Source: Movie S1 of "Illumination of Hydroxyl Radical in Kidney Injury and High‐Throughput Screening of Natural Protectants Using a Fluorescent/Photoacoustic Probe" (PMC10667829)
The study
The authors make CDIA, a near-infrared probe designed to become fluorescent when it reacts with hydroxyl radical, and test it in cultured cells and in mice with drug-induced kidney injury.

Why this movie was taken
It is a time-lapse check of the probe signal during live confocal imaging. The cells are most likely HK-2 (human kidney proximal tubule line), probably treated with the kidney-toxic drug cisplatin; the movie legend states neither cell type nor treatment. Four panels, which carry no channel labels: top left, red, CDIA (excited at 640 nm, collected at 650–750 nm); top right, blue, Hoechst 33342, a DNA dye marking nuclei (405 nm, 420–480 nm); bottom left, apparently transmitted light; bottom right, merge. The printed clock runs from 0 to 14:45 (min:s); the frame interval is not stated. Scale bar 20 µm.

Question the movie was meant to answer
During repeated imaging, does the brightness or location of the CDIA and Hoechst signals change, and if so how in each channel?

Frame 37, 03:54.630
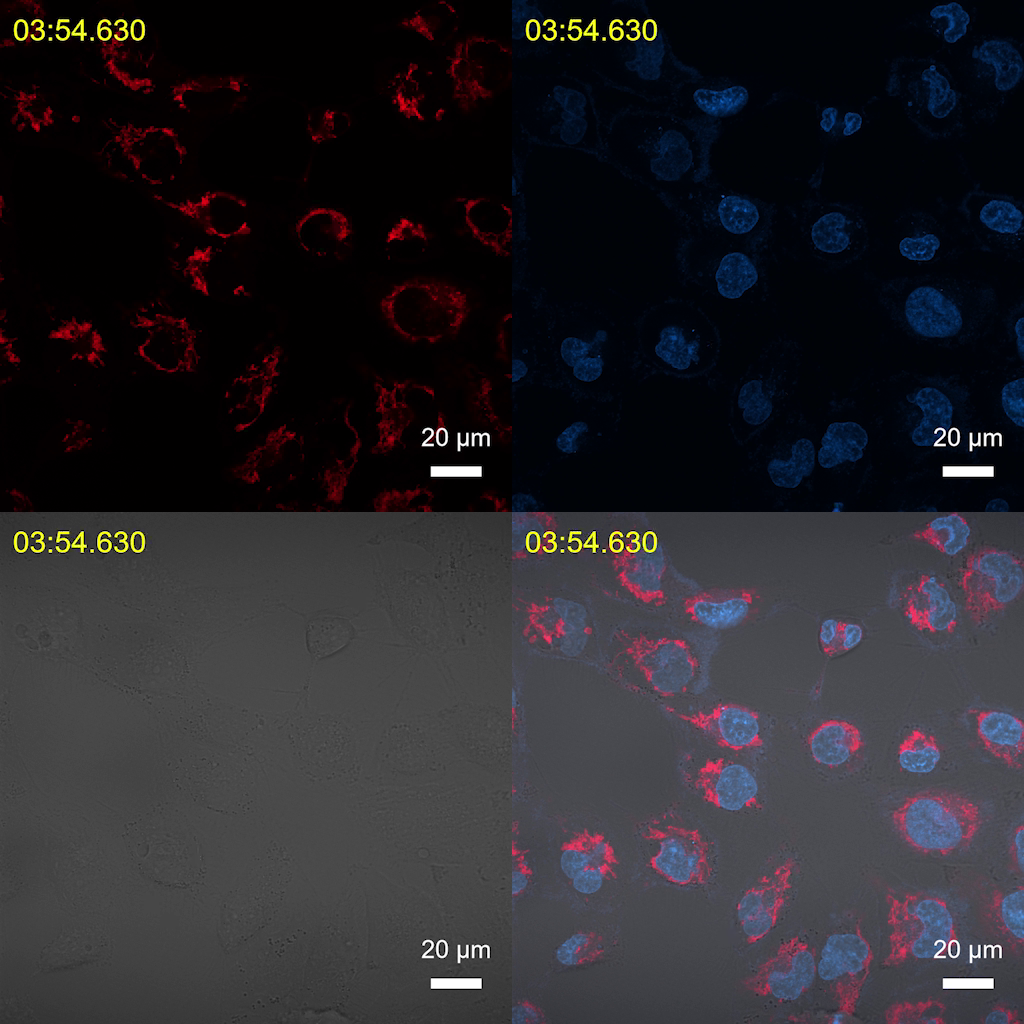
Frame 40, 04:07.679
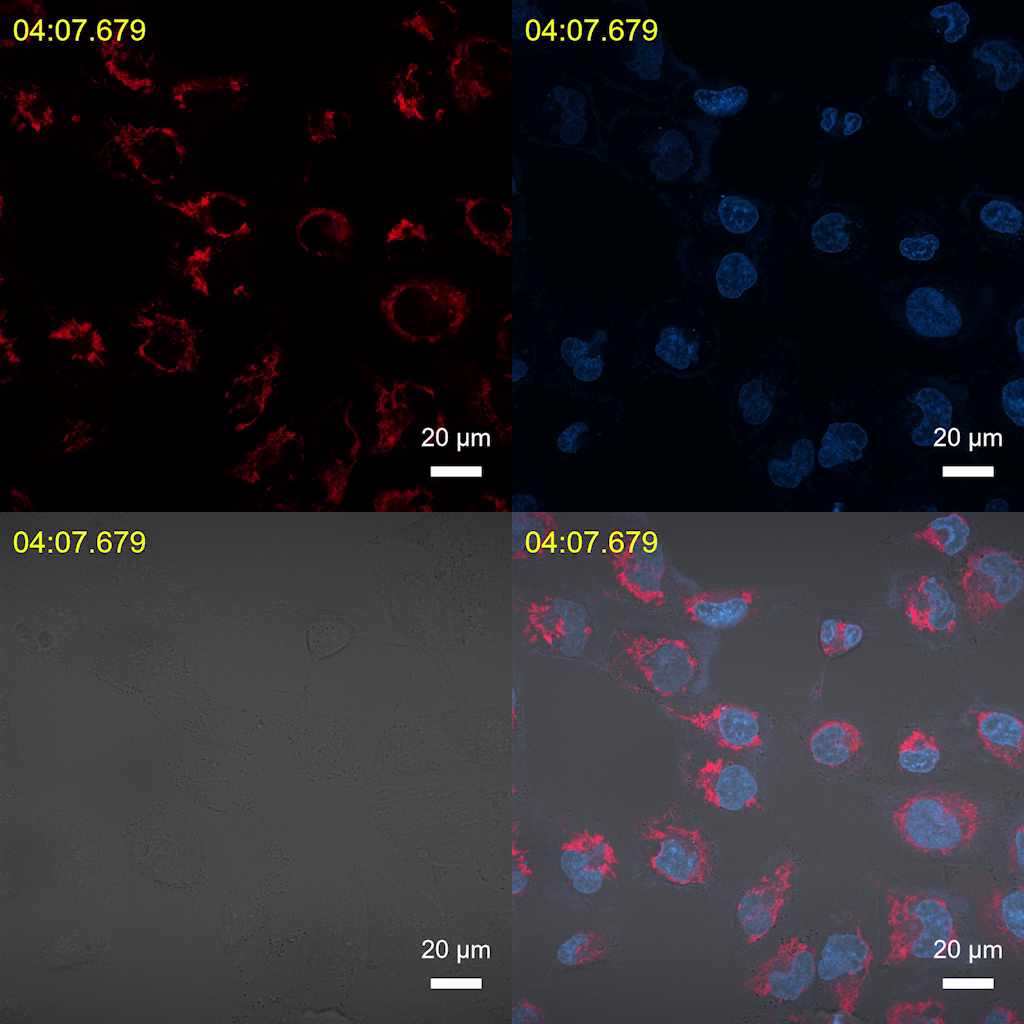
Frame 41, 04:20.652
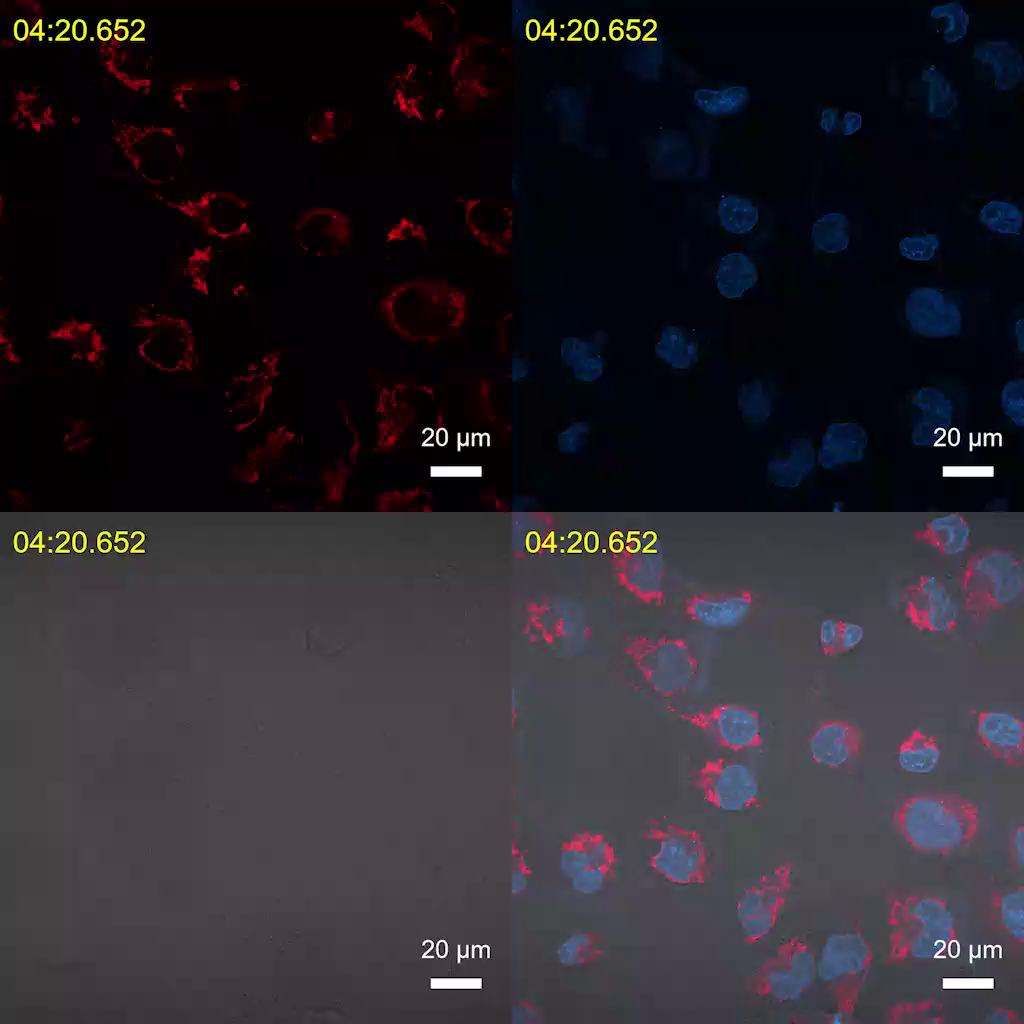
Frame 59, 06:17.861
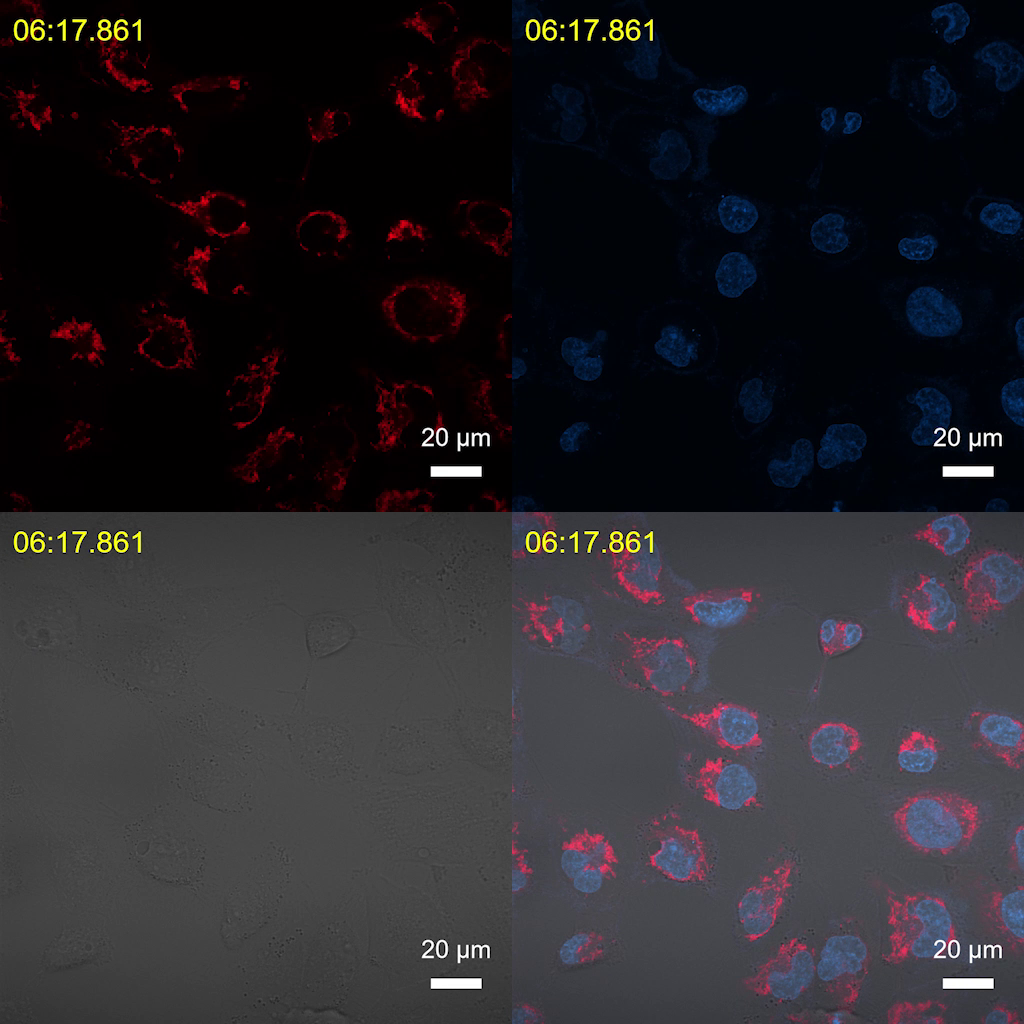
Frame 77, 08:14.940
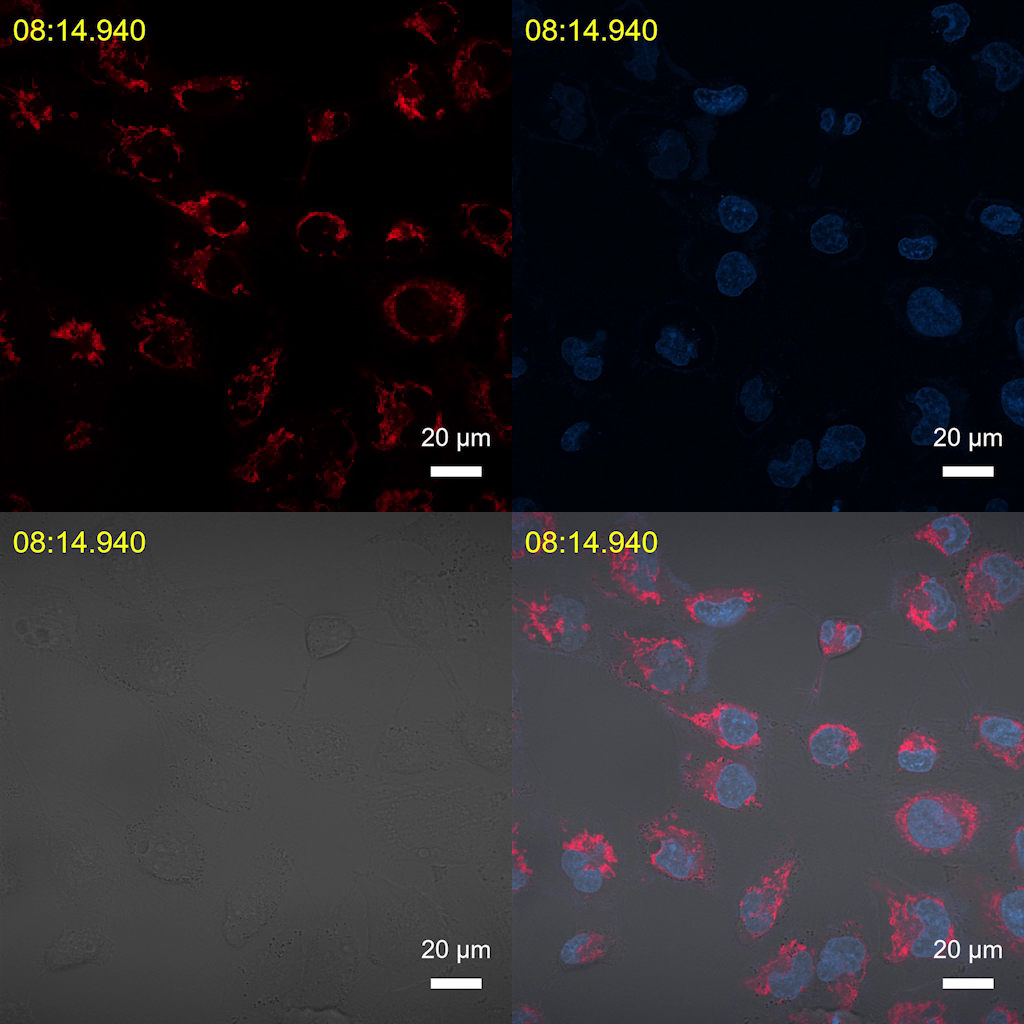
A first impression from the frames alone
Cells lose and regain their CDIA thread pattern one at a time. Frames: at least five cells abruptly swap sharp perinuclear CDIA threads for haze, at different times, while their neighbours stay sharp. The compact cell and the round-nucleus cell rebuild threads or clumps within roughly two to three minutes; the upper-left cell does not. Knowledge: cationic dyes can leave depolarised mitochondria and re-enter when potential returns, and illumination can trigger this. Inference: the oxidised product may be held by membrane potential. If so, CDIA pattern and brightness report mitochondrial state as well as hydroxyl radical, which matters for how the probe is read.

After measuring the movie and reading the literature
Kidney cells briefly spill a mitochondrial dye
In one film, 7 of 22 kidney cells measured suddenly lost a radical-sensing dye from their thread-like mitochondria into a haze, and 6 of those 7 at least partly rebuilt the threads within minutes; the cause, probably a dip in mitochondrial voltage, was not tested.

What decides the mechanism is missing: no potential dye, uncoupler, z-stack or light-dose control exists in these files. What can be checked is the pattern, and it is there.

In 7 of 22 measured cells of Movie 1, bright CDIA threads drop within 52 s to 0.65-0.81 of their level while the dim surround rises 1.10-1.62-fold; 15 cells under the same light never pass the same rule, which was set after seeing the cells. Six of seven rebuild thread contrast at least partly, for example the round-nucleus cell 0.74 to 0.98 and the compact cell 0.44 to 0.86, mostly over 2.5-6 minutes. The upper-left cell does not. The first reader's description is right, with two changes: there are seven cells rather than five, and 'one at a time' is loose, because four begin within about 40 s, a cluster noticed after the fact.

Artefacts: the field does not drift, and Hoechst contrast in the same cells is 0.94-1.16 in six of seven; the upper-left is 0.90 and unreliable. Whole-field codec refreshes at frames 41 and 132 mimic haze everywhere, so the test avoided them; they still exaggerate the compact cell's low point. The merge panel agrees.

The inferred explanation is a temporary fall of mitochondrial potential releasing a positively charged dye. CDIA colocalises with MitoTracker. Against a simple version, haze gained in the plane makes up less than half of the thread loss in five of seven cells and none of it in the lower-edge cell. Dye may spread above, below or out of the cell, or some threads may have moved; the bottom-edge cell, not counted, looks like movement. Light is plausible because events start only after 3-4 minutes and other cells haze gradually, but cisplatin injury or spontaneous flicker fits equally well. Movie 2 shows no such event, though it is dim and uses other lasers.

The authors cite this movie for no photoactivation or photobleaching. Figure S27 plots this very field; its Area 1 trace contains an uncommented dip and recovery that I reproduce in the small right-middle cell. S26 is too coarse to show it.

The kind of event is known: light makes TMRM leave and re-enter myotube mitochondria reversibly, with proper controls, and cationic probes leak when potential falls. What remains new is seeing it with this radical probe. It is a caution about reading thread pattern and local brightness. Whole-cell brightness changes 0-17% per event, small beside the reported 23-fold cisplatin response, so it does not overturn the paper.

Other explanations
1) Threads moving or tilting out of the single plane. For: incomplete in-plane gain; the bottom-edge cell shows what movement looks like; lower-edge, right-edge and upper-left are weakest. Against: no drift, Hoechst contrast 0.94-1.16 in six of seven, surround rises in seven, threads return. About 15% as the main cause over the set.
2) Codec artefact. For: real refreshes at f41 and f132. Against: all seven pass in windows that avoid them, and the merge panel agrees. About 3%.
3) Mitochondrial swelling or fission without loss of potential. For: compressed pixels limit detail. Against: diffuse rise beyond threads. About 8%.
4) Local bleaching or new activation of CDIA. For: field red rises about 15%. Against: does not explain threads lost and rebuilt with haze between. About 4%.
Trigger rivals, same release: cisplatin injury or spontaneous flicker, together about 50%. The f68-72 cluster hints at a shared trigger but is post hoc.

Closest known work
NEAREST: PMC4244163 (opened). Illumination of TMRM-stained myotubes causes reversible potential flickering with dye efflux and re-uptake, attributed to pore opening, tested with CsA and checked for focus with a potential-insensitive marker. Same: cationic dye, light, reversible. Differs: domains within muscle cells, dedicated dye, real controls. Left as new: the same kind of pattern in a hydroxyl-radical reporter, in its own stability movie, without those controls.
PMC9146742 (opened): TMRM photon-stress model, cardiomyocytes.
PMC8161535 (opened): MitoTracker Red lost under light, attributed to phototoxic depolarisation.
PMC6383331 (opened): cationic probes leak on CCCP; no recovery.
PMC3587568 (opened): TMRM release and oscillations, asynchronous between neurons, partly non-mitochondrial.
PMC4303146 (opened): NIR cyanines lose mitochondrial signal with CCCP.
PMC6011035 (opened): general caution on charged mitochondrial analyte probes.
PMC10627182 (opened): far-red potential dye.
PMC11853634 (opened): phototoxic mitochondrial shape change with red dyes.
None found reports CDIA (nine to ten title/abstract searches).

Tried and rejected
Drift registration (none). Hoechst contrast as focus control (stable except upper-left). Merge panel as second copy of red (agrees). Frame differences exposed codec refreshes that cause false dips in all cells, also in Movie 2. In-plane mass balance: came out incomplete in 5 of 7, against simple redistribution within the plane. Not counted: slow hazing (center, UR, small, starL); R3 dip at f36-42 (codec); UL2 (0.88, surround 1.08, just misses); lowmid at f74-82 (0.89, 1.13, just misses); bottom-edge (no haze). The nucleus-mask readout was dropped because haze drifts slowly. Movie 2: no clear event. Claims narrowed since first draft: mechanism 80% to 70%, light 60% to 50%, interpretation to cannot tell.

